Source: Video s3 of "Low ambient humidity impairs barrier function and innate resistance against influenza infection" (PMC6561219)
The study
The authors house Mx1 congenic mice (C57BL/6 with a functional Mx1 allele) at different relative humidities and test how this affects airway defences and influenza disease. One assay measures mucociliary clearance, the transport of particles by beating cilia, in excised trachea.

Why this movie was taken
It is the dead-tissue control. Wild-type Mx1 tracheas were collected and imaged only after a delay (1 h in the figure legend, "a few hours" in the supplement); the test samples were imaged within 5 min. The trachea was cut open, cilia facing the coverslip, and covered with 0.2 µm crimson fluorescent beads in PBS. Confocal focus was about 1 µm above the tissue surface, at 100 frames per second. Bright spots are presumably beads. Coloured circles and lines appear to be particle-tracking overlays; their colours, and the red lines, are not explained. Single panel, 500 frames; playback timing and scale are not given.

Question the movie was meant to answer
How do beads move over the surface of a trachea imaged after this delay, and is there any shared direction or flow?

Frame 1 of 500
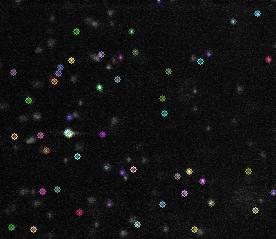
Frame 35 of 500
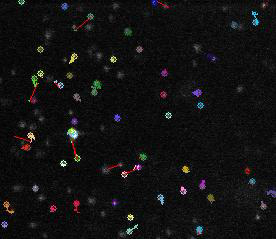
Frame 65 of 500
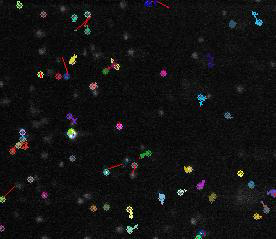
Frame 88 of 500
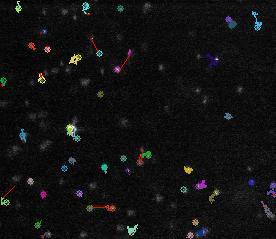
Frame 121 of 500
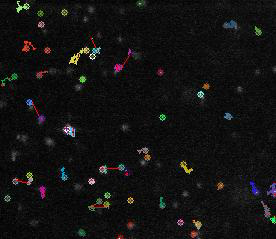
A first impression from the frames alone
A slow shared drift survives in the delayed trachea and is strongest in one part of the field. The track averages in my notes give a common drift of about 0.016 pixels per frame overall, about 0.04 low on the bead-rich side, and nothing clear elsewhere. No single frame shows it, because random steps dominate. In the last interval about three in four beads there end higher. Whole-tissue sliding is unlikely because one fixed bead does not move. Evaporation, convection, settling of the mount or a patch of surviving, weakly beating multiciliated cells could each drive it. The last would mean that the 'dead' control is patchy rather than uniformly silent. I am fairly sure of the drift and unsure of its cause.

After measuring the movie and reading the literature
Weak local flow persists over the "dead" trachea
In the one movie of a trachea filmed as a dead, flow-free control, beads in the lower left of the view drift slowly but steadily upward while the rest of the field shows no clear common drift; what moves the fluid was not tested.

The cause of this drift is untested. The decisive controls (fixed tissue, bare glass, imaged cilia, a second dead trachea) do not exist among these movies, and the one indirect search for beating cilia was negative. What follows concerns one field of one trachea.

A trachea left before imaging should show beads jittering with no common direction. Most of this field does; the lower left does not. I rebuilt bead paths from the ring overlays, ignoring the authors' links. In the left half below mid-height beads move up at 0.051±0.010 px per frame; the upper left gives 0.007±0.011. Beads without rings, found with overlays masked, give 0.066±0.012 in the same place and nothing clear in the upper left. Pooled, the lower left moves upward in 19 of 20 time blocks, and in both bead sets most long tracks there end higher (60 of 83; 49 of 68). Outside it the pooled drift is 0.005±0.005, so there is no field-wide flow.

The result survives correction for having looked at many regions (p about 0.0005), reverses when frames run backward, survives dropping the ten most upward tracks, and is absent from simulated still fluid in 6 of 6 runs. A fixed spot stays put, so the tissue is not sliding. Sideways drifts seen in one bead set are not repeated in the other, and I do not claim them.

What drives it? The fall over roughly 27 µm (scale inferred from diffusion) would suit a few surviving ciliated cells, and trachea stored in DPBS at 4 °C shows no significant loss of beating after 2 h. But the patch shows no shared 4-25 Hz motion, in a test that recovers an injected 0.1 px oscillation, and no extra stirring; isolated beating cells can also fail to generate flow. Slow mount flow shaped by uneven tissue fits the steadiness better than the small extent. I put mount flow at about 50% and residual cilia at about 30%.

The paper treats this sample as flow-free. Fig. 5D places it at about 1.5 µm/s, like water; that shared floor could hide a weak mean drift (inference). No other figure or supplement I read shows this experiment. The humidity contrast is not threatened: in pixel units the live flows are about three and eight times larger and nearly uniform, if magnification and frame rate match. In this field at least, the zero of the assay is not quite zero, and a mean velocity vector would show it.

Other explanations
1. A few surviving, weakly beating ciliated cells in or below LL (about 30%, untested directly). For: local extent; steady direction; mouse trachea kept in DPBS shows no significant loss of beating or flow after 2 h at 4 °C (PMC13564408); both live movies also move partly upward, but mounting orientation is unknown. Against: no beat-band signal, none in 36 small cells either; no extra stirring; isolated beating cells in that paper gave no meaningful flow. How this tissue was kept during the delay is not stated. Incoherent beating could evade my test.

2. Stage drift, tissue sliding or settling of the whole mount: under 2%. Fixed spot stays put; UL beads do not drift in the same frames. Only one fixed spot was found, and it lies outside LL. Settling that squeezes fluid sideways stays within the leading reading.

3. False links or overlay artefact: under 3%. Gray beads with overlays masked agree; time reversal flips the sign; simulated no-flow beads give no such drift in 6 of 6 runs.

4. Chance or selected region: about 0.1%.

5. Selection of in-focus beads near a sloping wall without flow: about 3%. An equilibrium process with time-symmetric selection has zero mean displacement (established knowledge).

6. Height above tissue alone (all fluid moves, LL merely higher): weak; bead numbers are similar in drift-free UL. Brightness gives no clean depth trend (dim -0.052, mid -0.040, bright -0.107, each ±0.02-0.03), so depth is not excluded.

7. Vibration: shared jitter at 27-42 Hz across the field, in all regions, so it cannot give a local net drift.

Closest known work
NEAREST: PMC13564408 (opened, passages). Same: excised mouse trachea, PBS-type medium, bead flow, Brownian reference. No significant loss of cilia motility or flow after 2 h in DPBS at 4 °C; reduced later. In badly stored plain-saline samples isolated beating cells persisted without meaningful flow. Differs: no local bead drift mapped in a nominally dead control. LEFT AS NEW: only that this paper's one published dead-control field contains a local, steady drift of about 0.06 px/frame; not its cause.

PMC8478152 (opened, passages): treats in-plane bulk drift as a routine nuisance subtracted in particle tracking. Same: slow shared drift on Brownian motion. Differs: no tissue, not local.

PMC2654158 (opened, no relevant passage), PMC5510807 and PMC12566158 (opened, search terms not found). Abstract openings only: PMC10527713, PMC8008965.

I found no report of localised drift in such a control, within a limited search.

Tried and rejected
Shared beat-frequency signal in LL and 36 small cells: none. Raised diffusion in LL: none. Net displacement over 1 s: only 8 tracks. Depth by brightness: inconclusive. Horizontal drift in the central ninth and upper right: not repeated in gray beads. Field-wide drift: disappears once LL is removed. Bright aggregate as a fixed reference: rejected, its centroid wanders several pixels. Live flow direction as a guide: orientation unknown. Beat-band test in the live movies: impossible, only every fifth frame decoded, so its only positive control is an injected signal.

